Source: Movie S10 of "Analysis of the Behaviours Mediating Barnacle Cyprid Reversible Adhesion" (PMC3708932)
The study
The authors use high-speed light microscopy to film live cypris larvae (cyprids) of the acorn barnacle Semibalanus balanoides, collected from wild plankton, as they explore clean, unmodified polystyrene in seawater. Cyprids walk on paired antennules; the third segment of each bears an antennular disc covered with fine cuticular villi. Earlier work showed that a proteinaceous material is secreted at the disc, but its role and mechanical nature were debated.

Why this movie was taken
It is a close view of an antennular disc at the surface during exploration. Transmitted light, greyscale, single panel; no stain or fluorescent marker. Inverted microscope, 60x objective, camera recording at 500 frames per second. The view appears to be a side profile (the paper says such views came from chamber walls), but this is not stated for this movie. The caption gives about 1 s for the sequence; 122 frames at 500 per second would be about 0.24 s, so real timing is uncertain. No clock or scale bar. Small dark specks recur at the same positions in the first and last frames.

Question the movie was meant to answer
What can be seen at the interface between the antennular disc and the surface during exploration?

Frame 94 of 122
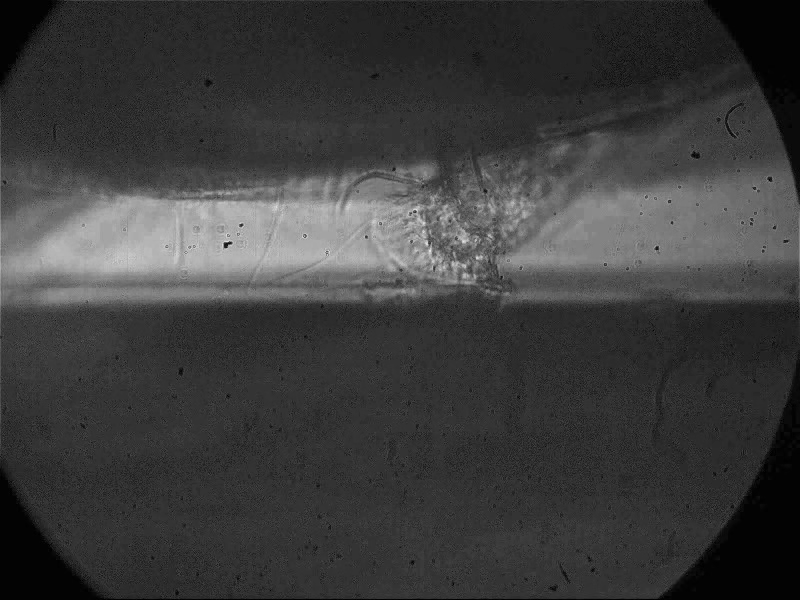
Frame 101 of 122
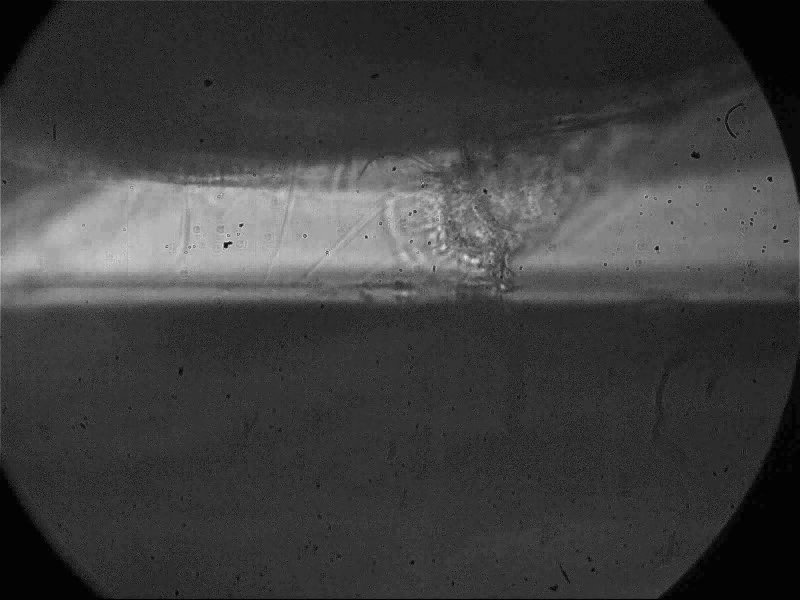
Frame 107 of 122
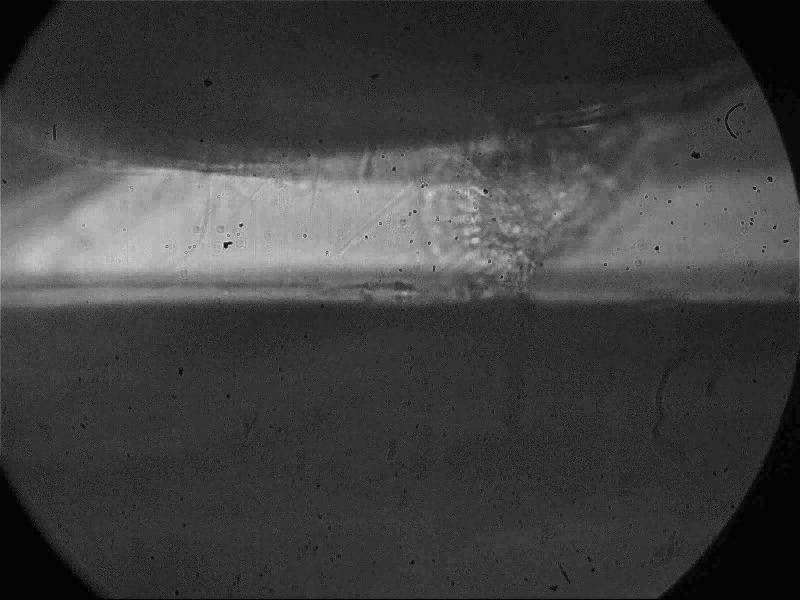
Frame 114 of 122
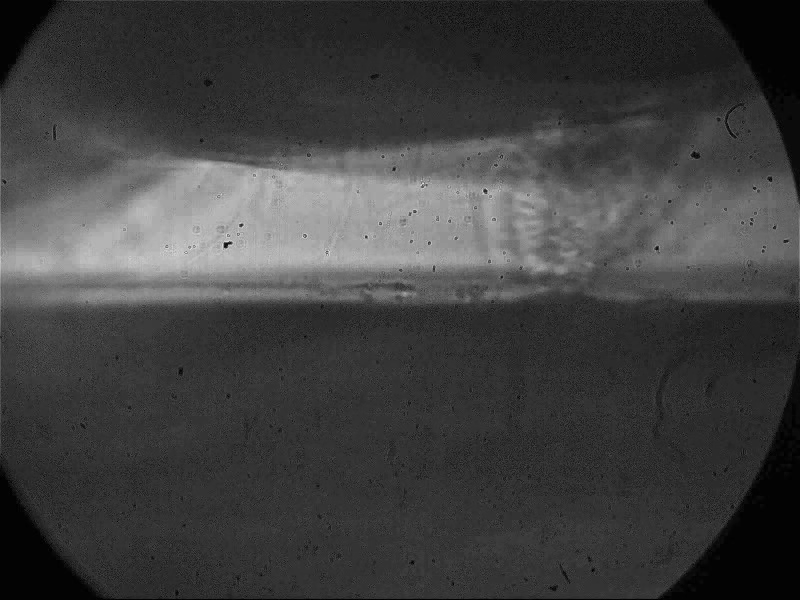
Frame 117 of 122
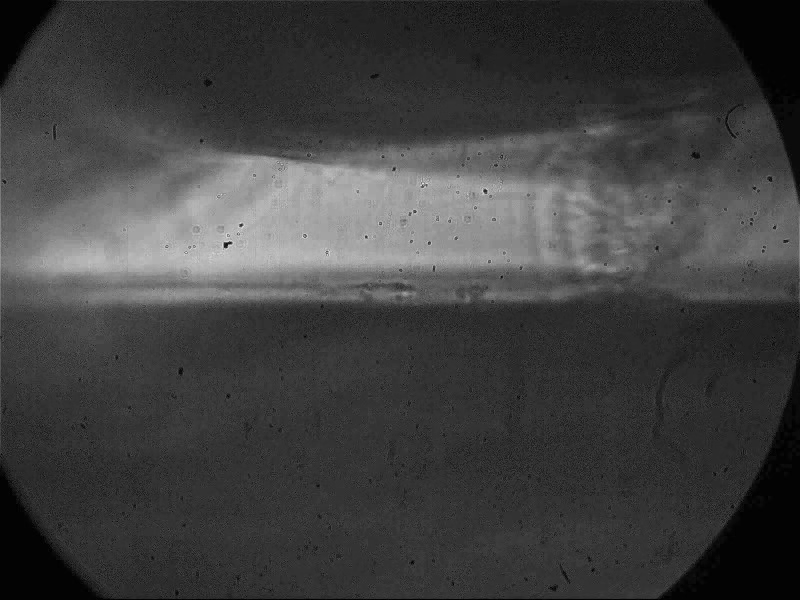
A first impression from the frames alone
Two separate deposits appear to stay on the plastic after the disc leaves, one near each end of the peel. Seen: as the foot withdraws, dark material is uncovered at the near margin and a second patch nearer the lip. Neither moves, spreads or follows the disc through frame 122. Established: exploring cyprids leave proteinaceous footprints. Inference: an incomplete footprint may be left, with material remaining near the first-peeling rim and near the last-held contact, so failure within the secretion, or between secretion and disc, would be local rather than uniform. The foot covered most of the site at the start, so earlier debris is not excluded.

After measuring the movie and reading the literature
Barnacle larva's foot leaves patchy glue print
In one filmed step, a barnacle larva peeled a sticky foot off plastic and two dark marks, probably its temporary glue, stayed behind; the paper already points to both marks in a figure.

What cannot be tested comes first. The disc already covers the site in frame 1, so the bare plastic is never seen, and nothing labels protein. This is one peel by one cyprid.

A barnacle cyprid walks on two sticky antennular discs and leaves protein footprints. Here one disc, seen from the side, peels off polystyrene, and the first reader noticed two dark marks left behind. They are there, in 1 of 1 peel. A streak with small blobs beneath it is uncovered as the left rim lifts, then a compact patch nearer the lip. They are about 14 and 8 micrometres long and 10 apart, inside a disc base of about 40. They are fixed after frame 116 and far darker than wall to their left. They are not dust, which is visible throughout.

Three details narrow the first account. The left mark is not still from frame 94: its inner end lies 5 pixels above its final height at frame 90 and sinks to zero by 118, while its first-exposed end moves only half a pixel. Clean wall tracked the same way drifts by 1.25 pixels in the other direction, so only the larger, early shifts count. Second, the right mark is not under the last contact: the lip holds further right, and that site ends as bright as clean wall. Third, the gap may not be bare. It is darker than clean wall in the lower band but not in the upper one, so one uneven film and two separate deposits are about equally likely.

The best explanation is temporary adhesive left unevenly by this step, about 80%. Graded settling suits stretched material falling back. Old debris remains possible, especially for the right mark. Of five other movies opened, only S2 is a comparable peel, and it shows no new mark; a copy of this print added to S2 would have been detected even after blurring. That counts against regular visible deposition, in line with the authors' 'very occasionally'. Where the material failed, and whether patches follow peel direction, is untested.

The source paper has the finding. Figure 3C puts an arrow on each mark and calls them the deposited footprint, 3B marks stretched material, and the caption describes recoil to the surface. The other three figures show anatomy, shear and bubbles. Uneven and partial prints are known in sea stars. What is left is small: a possibly clean lip site in one event. Filming the site before touchdown and staining it after many steps would decide it.

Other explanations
(a) Debris or an older footprint, about 18%: the disc covered the site from frame 1, and the right patch and the first-exposed end of the left one show no motion of their own. Against: 3-5 px settling of the inner left streak. A mixture, with the right patch older, cannot be excluded.
(b) Optical dust or camera artefact, under 2%: dust specks are visible through all 122 frames, these marks are not.
(c) One continuous uneven film, or a ring seen edge-on, instead of two separate deposits: about even odds, given the mixed gap result. This concerns the shape of the residue, so it overlaps the best explanation.
(d) Lower blobs as mirror images in the plastic: undecided; fold correlation 0.69 and 0.71 at different heights (298.5, 292.5), and clean wall gave up to 0.55.

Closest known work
Nearest: PMC3708932 (source; opened in passages): the same event, both patches arrowed, stretching and recoil described. Left over: patch measurements, graded settling, the optically clean lip site and the mixed gap, all from 1 event. PMC6122182 (passages opened): sea star prints vary in amount within one print and partial prints occur; same kind of unevenness, different animal and collected prints. PMC5361150 (passages opened): cyprid temporary adhesive glands, cites footprints, no peel imaging in the passages read. PMC4951644 (passages opened): questions whether footprint protein comes from the disc and proposes frontal horn pores. PMC4275867 and PMC1686195 were unavailable. The atomic force and plasmon footprint papers cited by the source were not found by search, so print unevenness in cyprids may already be described there.

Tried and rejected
Drift and frozen frames: patches fixed after frame 116; frame differences never reach zero. A faint mark beside the rim (x about 341) in frames 1-75 does not match the end frames there (r 0.13-0.24), so it does not prove earlier debris; but a fainter region further left (x 298-318) matches throughout (r 0.75-0.86), partly because it contains a fixed dust speck, so some old marking on the wall is possible. Mirror fold test: inconclusive. Whole-box registration before frame 98 and column-minimum tracking before frame 92: spoiled by the overlapping disc, replaced by a check. Gap brightness at frames 110-113: spoiled by the limb over the reference wall.

